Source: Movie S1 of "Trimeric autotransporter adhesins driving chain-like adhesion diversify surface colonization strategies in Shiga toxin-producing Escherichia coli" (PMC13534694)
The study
The authors use live imaging, flow chambers, genome comparison and mutants to study EibG, a surface adhesin of certain Shiga toxin-producing E. coli. Such strains were already known, from fixed samples, to lie in a chain-like pattern on cultured host cells.

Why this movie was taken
It is the basic live recording of the bacteria without host cells. The strain is JNEC-KY208Δstx1 (serogroup O91), with the Shiga toxin gene stx1 deleted and the adhesin gene eibG left in place. Bacteria in LB medium settled on untreated glass in a thin tunnel chamber, unattached cells were washed off, and the chamber was sealed, so there is no applied flow. Imaging is dark-field at 37 °C with a 40× objective: there is no fluorescent marker, and brightness is light scattered by the cells, on a black background. Single panel. One frame every 10 s; the printed clock (min:s) runs from 00:00 to 58:20. Scale bar 5 µm.

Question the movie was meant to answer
How do individual bacteria and their arrangement change over about an hour of static culture, and how do any multicellular arrangements arise?

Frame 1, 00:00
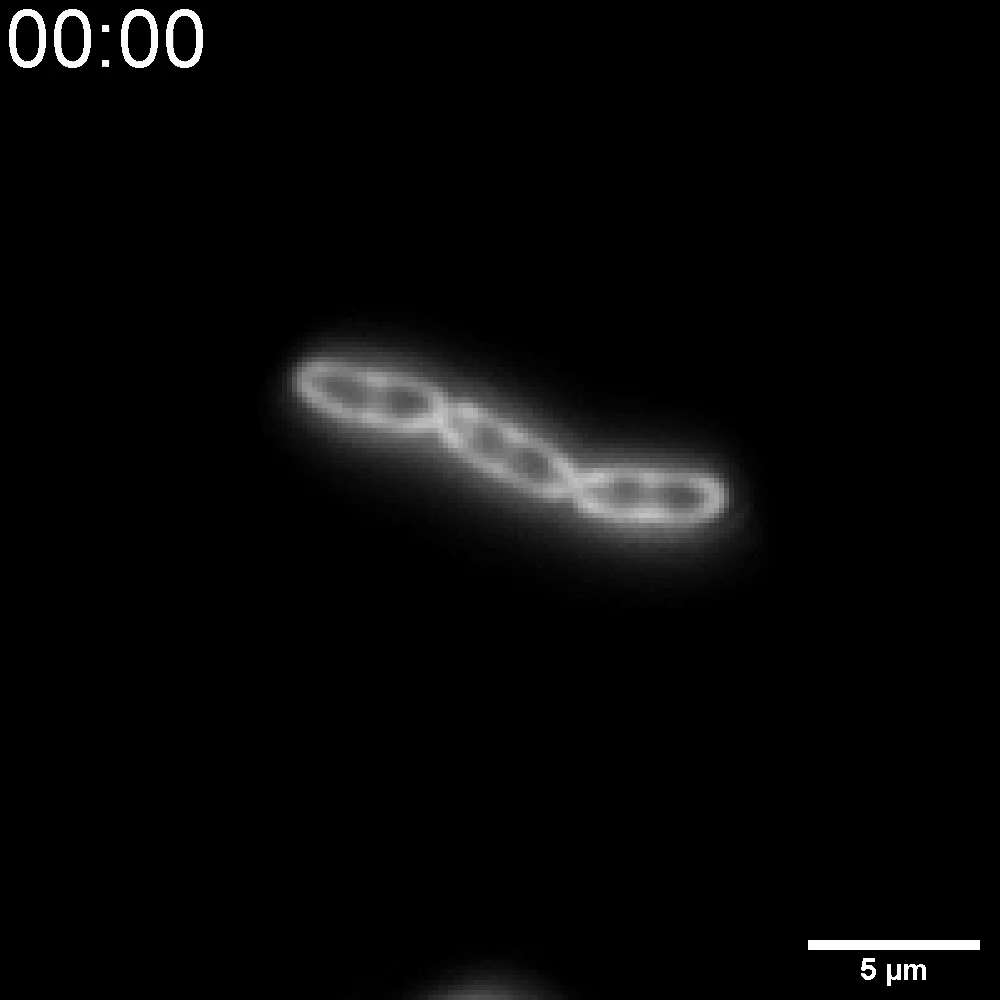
These are rod-shaped E. coli growing on glass in warm LB. Each rod elongates by inserting new wall along its sides, copies and segregates its chromosome, then builds a septum at mid-cell. In ordinary E. coli, amidases split the septal wall, and the daughters come apart or slip alongside each other into a compact microcolony. This strain also keeps EibG, which belongs to a family of trimeric autotransporter adhesins anchored in the outer membrane, so its cells may stick to the surface, to each other, or both. With no host cells and no flow, the movie tests whether chains arise by daughters staying attached after division, by separate cells meeting and sticking, or by failed septum splitting.

At the start, three rods, each about 4.4 µm long, already lie pole to pole. The envelope of each scatters as its own outline, narrowing to a pinch at both junctions, and the rods meet at angles, which suggests distinct cells with flexible joints rather than one filament. Each holds two darker zones separated by a brighter mid-cell band, probably segregated nucleoids, so all three may be approaching division. One frame cannot say how this trio formed; three cells could reflect unequal division timing, a lost sister, or a recruited cell.

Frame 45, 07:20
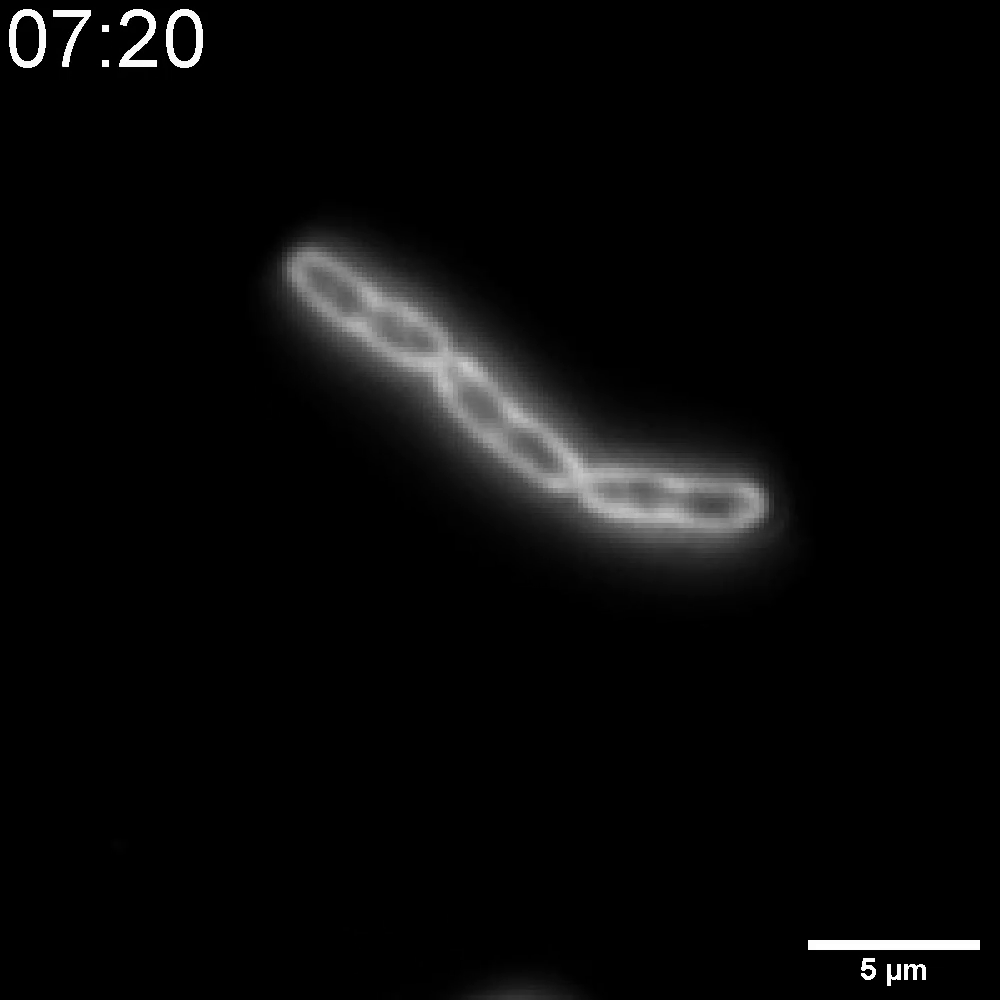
All three rods are growing at nearly the same rate and have begun to constrict for their next division. Each lengthens from about 4.4 to 5.5 µm in just over 7 minutes, an exponential doubling time of roughly 23 minutes, so the chain lengthens by growth and no cell joins it. A waist forms between the two darker zones of each rod, clearest in the rod at the swinging end. This strengthens the reading of segregated nucleoids with a division site between them, probably where FtsZ-directed septal synthesis is drawing the envelope inward. No division is yet clearly complete.

The old pole-to-pole junctions hold as this growth pushes the cells apart, and they act as hinges: the swinging end rod and the middle rod pivot, straightening one joint and bending the other more sharply. The third rod barely turns and its inner junction stays put, so it is probably held more firmly to the glass. Flexible joints fit separate cells stuck at their poles, though a residual envelope link remains possible.

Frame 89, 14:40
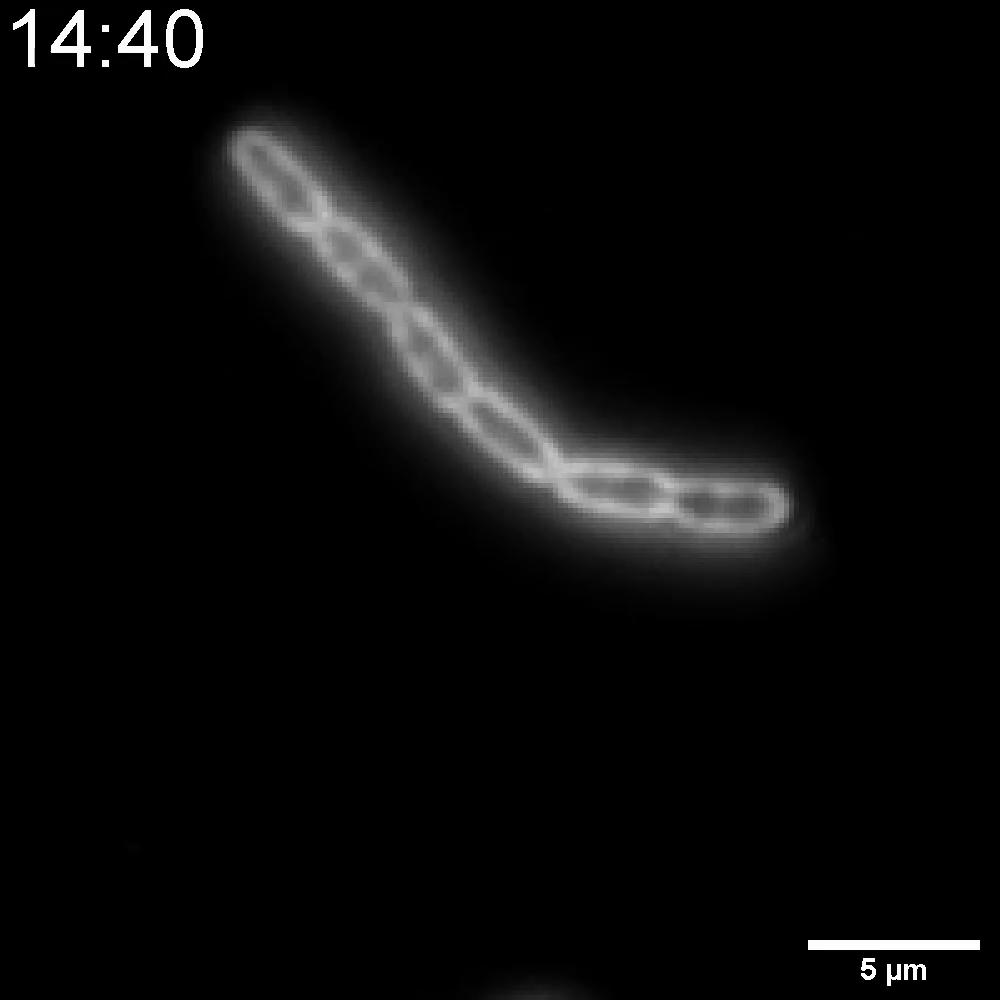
All three rods have now probably divided, and every pair of daughters has stayed joined at the new poles, so the chain goes from three cells to six without recruiting any. Each mid-cell waist deepens until it matches the old pole-to-pole junctions, leaving daughters of about 3.4 µm. The chain grows from about 16 to 20 µm, still doubling in roughly 22 minutes. The near-synchronous divisions fit a shared lineage but do not prove it.

The middle pair, straight before, now bends about 15° at its new joint, which favours a finished or nearly finished septum over a rigid filament. EibG could be holding the sister poles together, but dark-field cannot exclude a remaining envelope link. Several daughters already show two darker zones, probably the next round of nucleoid segregation.

The anchored pair extends in both directions about a nearly fixed centre, so its inner junction has moved after all; its hold on the glass is probably nearer that centre.

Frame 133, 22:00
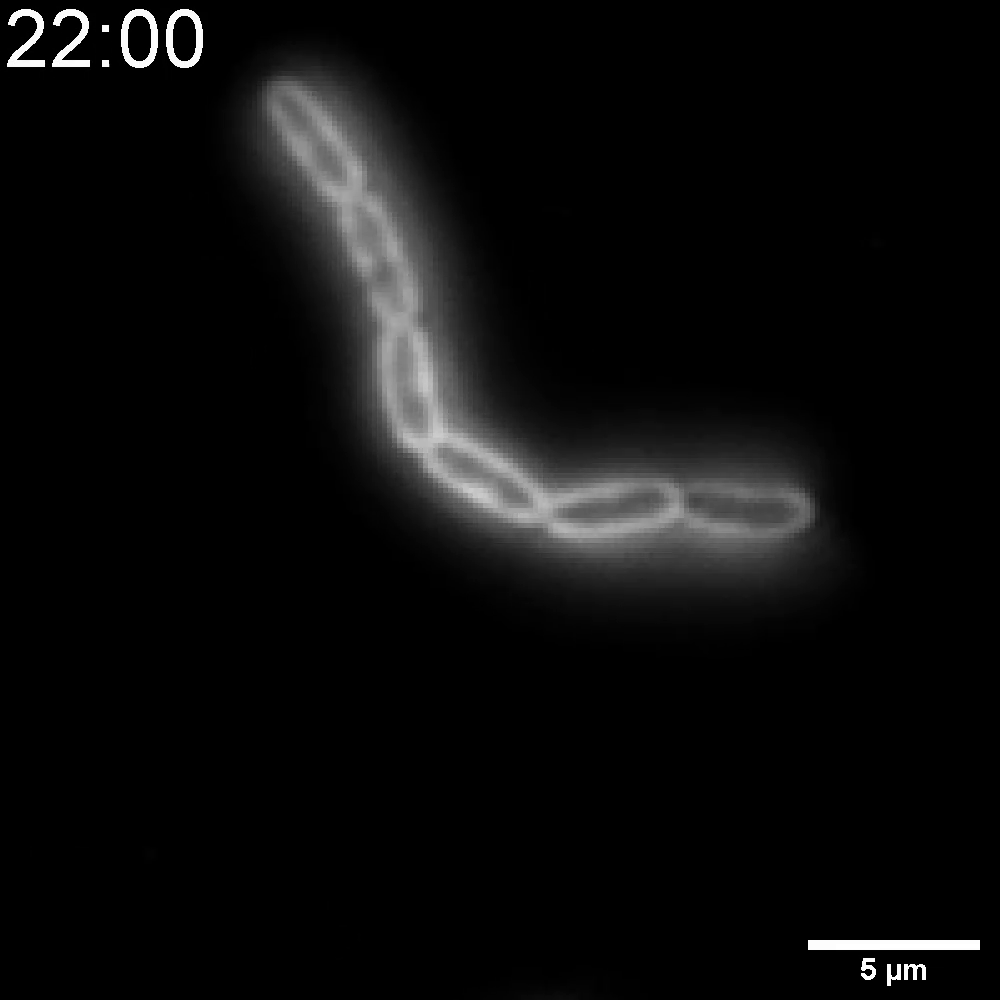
All six cells are elongating between divisions, and every junction, old or new, holds as the chain bends. Each rod lengthens from about 3.4 to 3.9 µm; no cell divides, leaves or joins. Growth looks slower than before, though cells tilting out of focus could shorten their apparent length.

The middle sisters swing from about 15° to nearly 50° apart, mostly before 19:30, and the other two sister joints also bend. This strengthens the case that all three septa are complete and that sister poles are held by a flexible link, perhaps EibG. The sisters pivot while staying tip to tip, without sliding alongside each other.

The anchored pair's shared joint hardly moves while its inner cell rotates about it, supporting attachment near there. Growth against such holds probably buckles the chain, although free swinging could contribute.

The anchored pair's paired dark zones have merged in appearance, so my earlier reading of segregating nucleoids was too firm for those cells.

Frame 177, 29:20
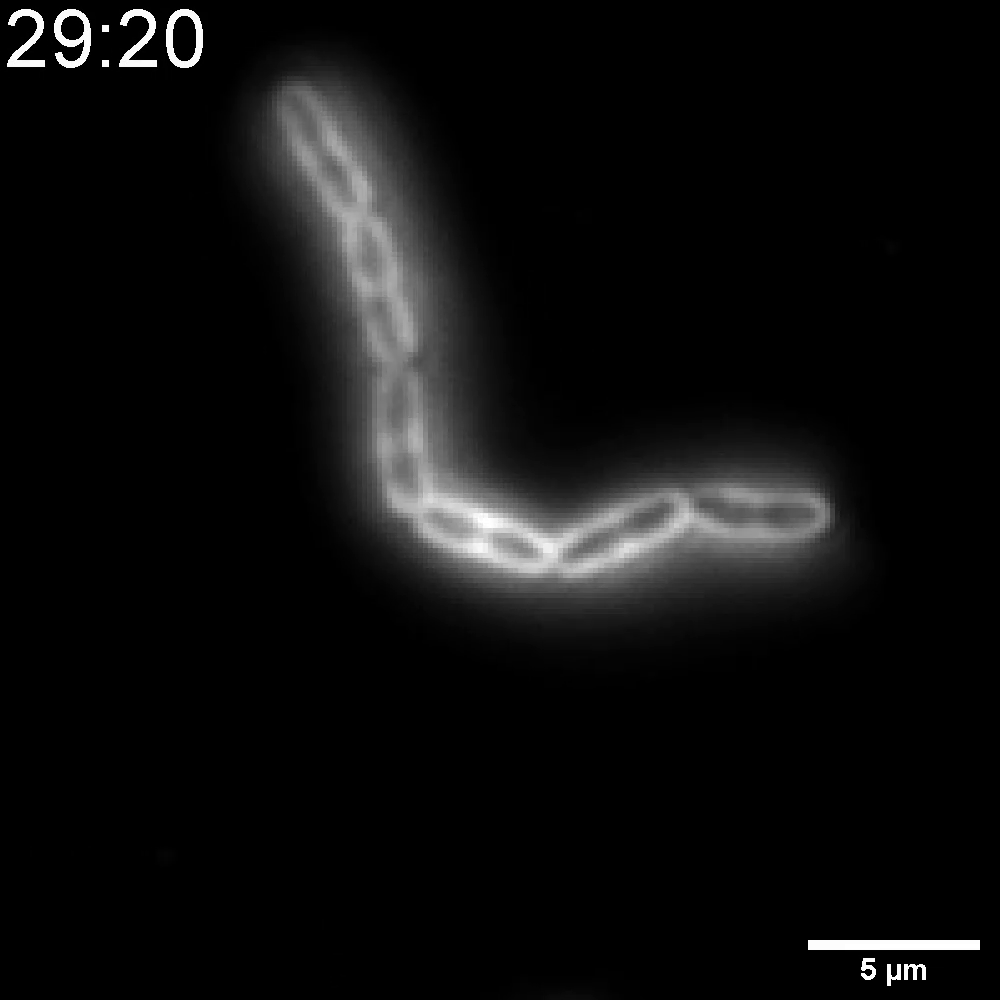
The chain is entering a second round of division, but less synchronously than the first, while its elongation slows. The second rod from the free end leads: its waist is now nearly as deep as an established junction, so it has perhaps already divided into two daughters of about 2.2 µm. Its neighbour and the next rod, the middle sisters, show clearer paired zones and narrowing, whereas the other cells have shallower waists. Total length rises only about 8-10%. Tilting could hide some growth, but depletion of oxygen or nutrients in the sealed chamber is possible.

All the older junctions hold, and no cell joins or leaves. The anchored pair's shared joint and the chain's far tip barely move, while the joint between the middle sisters shifts outward by nearly 2 µm and bends past 60°. Both ends staying put favours buckling of a growing chain between points of hold or drag over free swinging. The bent sisters still do not slide side by side, so their link is strong at the poles yet flexible.

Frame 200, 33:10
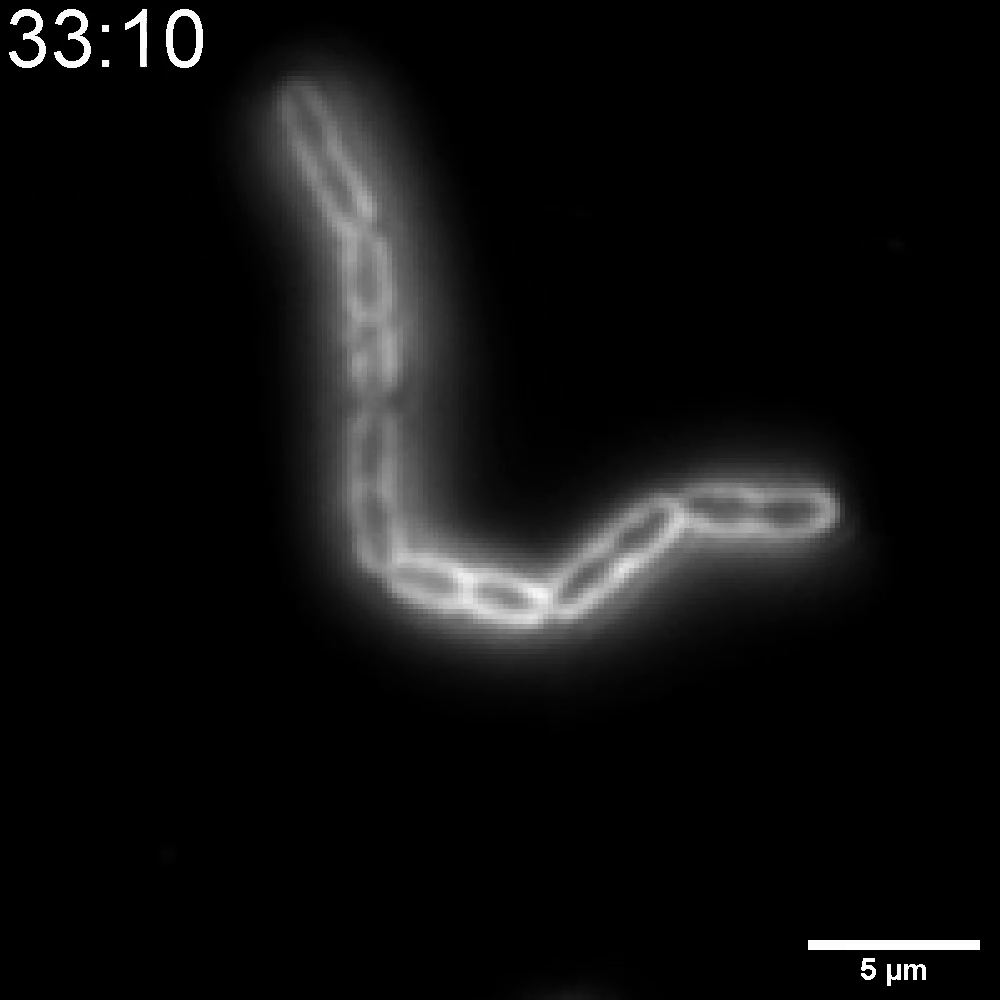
The growing chain keeps buckling between its two held points as the second round of division proceeds. Each of the six older units lengthens from about 4.2 to 4.7 µm, so total length rises 11-14% in under 4 minutes, a doubling time of 20-25 minutes. That argues against lasting nutrient or oxygen depletion. Growth has returned to its early pace without an obvious catch-up burst, so the earlier slowdown may have been a real lull, a shortening of apparent length by tilt, or both.

The far tip and the anchored pair's joint barely move while the middle sisters' joint is pushed outward by another 2 µm and bends past 70°. Neighbouring joints also fold more, so the extra length goes into rotation at flexible poles.

The middle sister nearer the anchored pair now shows two rounded compartments of about 2.4 µm with a bright boundary between them, so it has probably divided or nearly so. Its sister scatters more weakly, but it too now carries a band across a mid-cell waist, so septation there is under way. The anchored pair is still constricting. No link breaks and no cell joins, which further supports sister retention as the source of this chain's growth.

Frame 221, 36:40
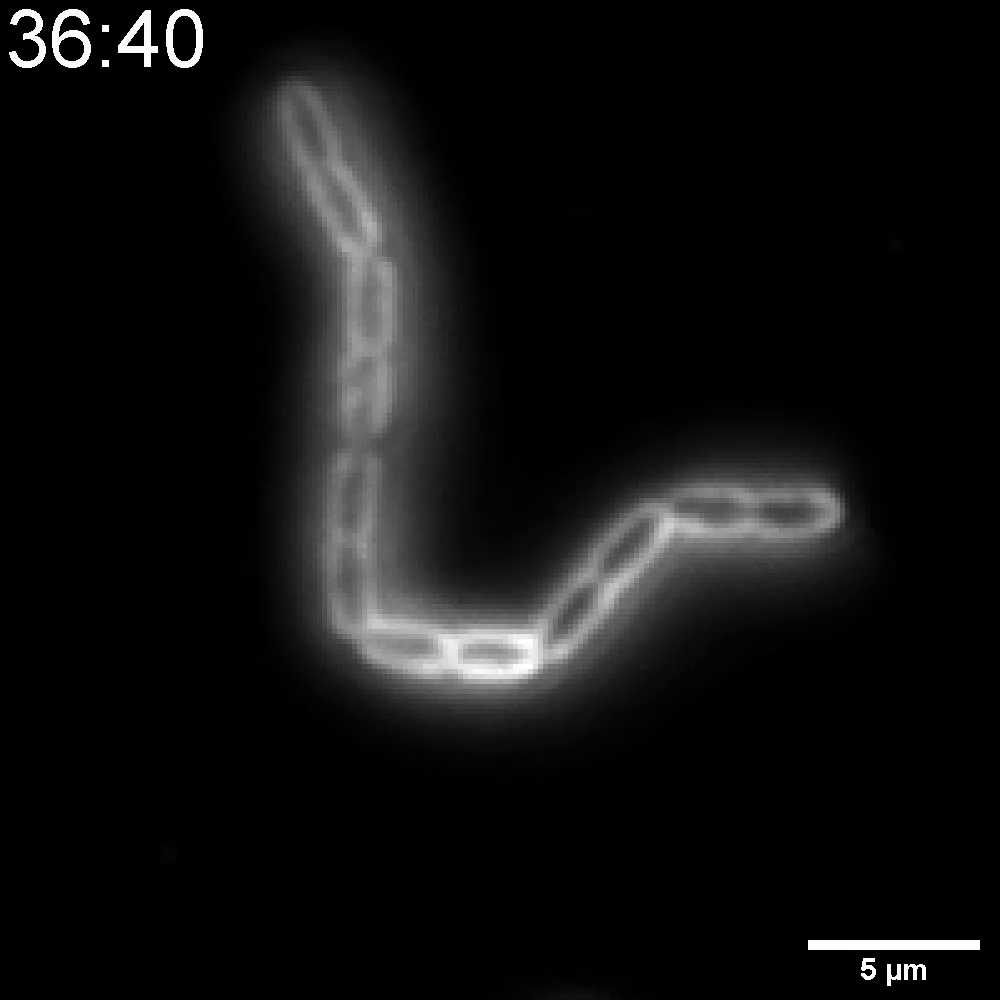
The second round of division is spreading along the chain, and again the daughters stay together. The anchored pair's inner cell has pinched to a narrow neck, and its halves now meet at a slight angle, so it is probably two cells of about 2.7 µm. The free-end cell has a similarly deep waist and the anchored outer cell is close behind. The middle sister nearer the free end scatters weakly, but a band still crosses its mid-cell waist, so it too is probably close to division. The chain therefore approaches twelve cells without recruiting any.

Each older unit lengthens by about 12%, a doubling time of 20-22 minutes, which argues further against depletion in the sealed chamber. The free-end tip stays in place while the middle sisters' joint moves outward by another 2 µm or so and bends close to a right angle, yet their poles stay linked and they do not slide alongside.

The anchored pair's shared joint shifts inward by about 0.3-0.4 µm while its outer cell's far pole barely moves, so I correct the earlier placement: the hold is probably along that outer cell.

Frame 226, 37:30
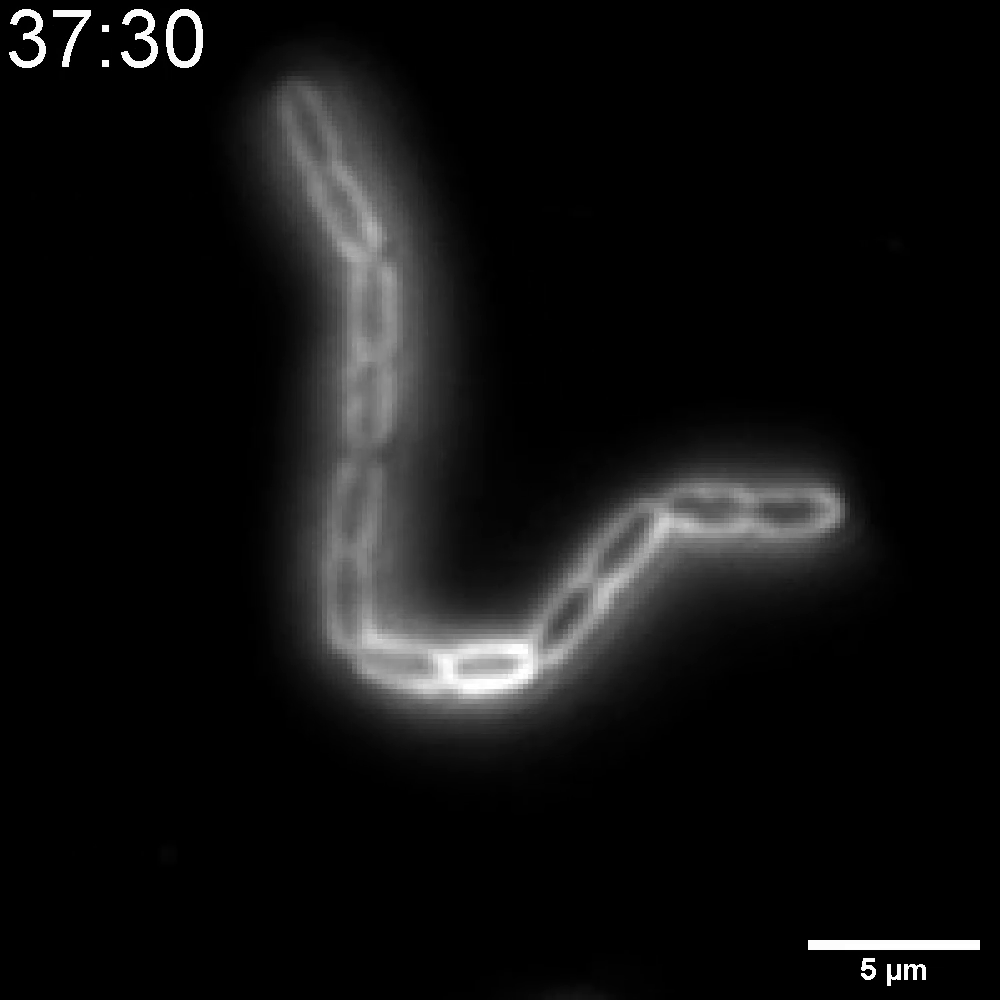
The chain keeps growing and buckling without a new break or recruit, and its youngest joints now begin to act as hinges. The middle sister nearer the anchored pair had two nearly aligned halves; now they meet at a shallow angle of roughly 10-15°, with the half beside the anchored pair tilting up toward it. A single rigid rod would not bend like this at mid-cell, so septation there is probably complete, and the sister poles hold together through a flexible link that could be EibG or residual envelope.

The middle sister nearer the free end keeps its mid-cell band and waist, with its two compartments still almost in line. It is probably close to or past division, but it gives no hinge test yet.

The far tip stays put while the bend at the middle sisters' joint is pushed about 0.3-0.4 µm farther out, close to its earlier pace. Growth over 50 s is too small to measure reliably, but this steady displacement fits continued elongation between held ends.

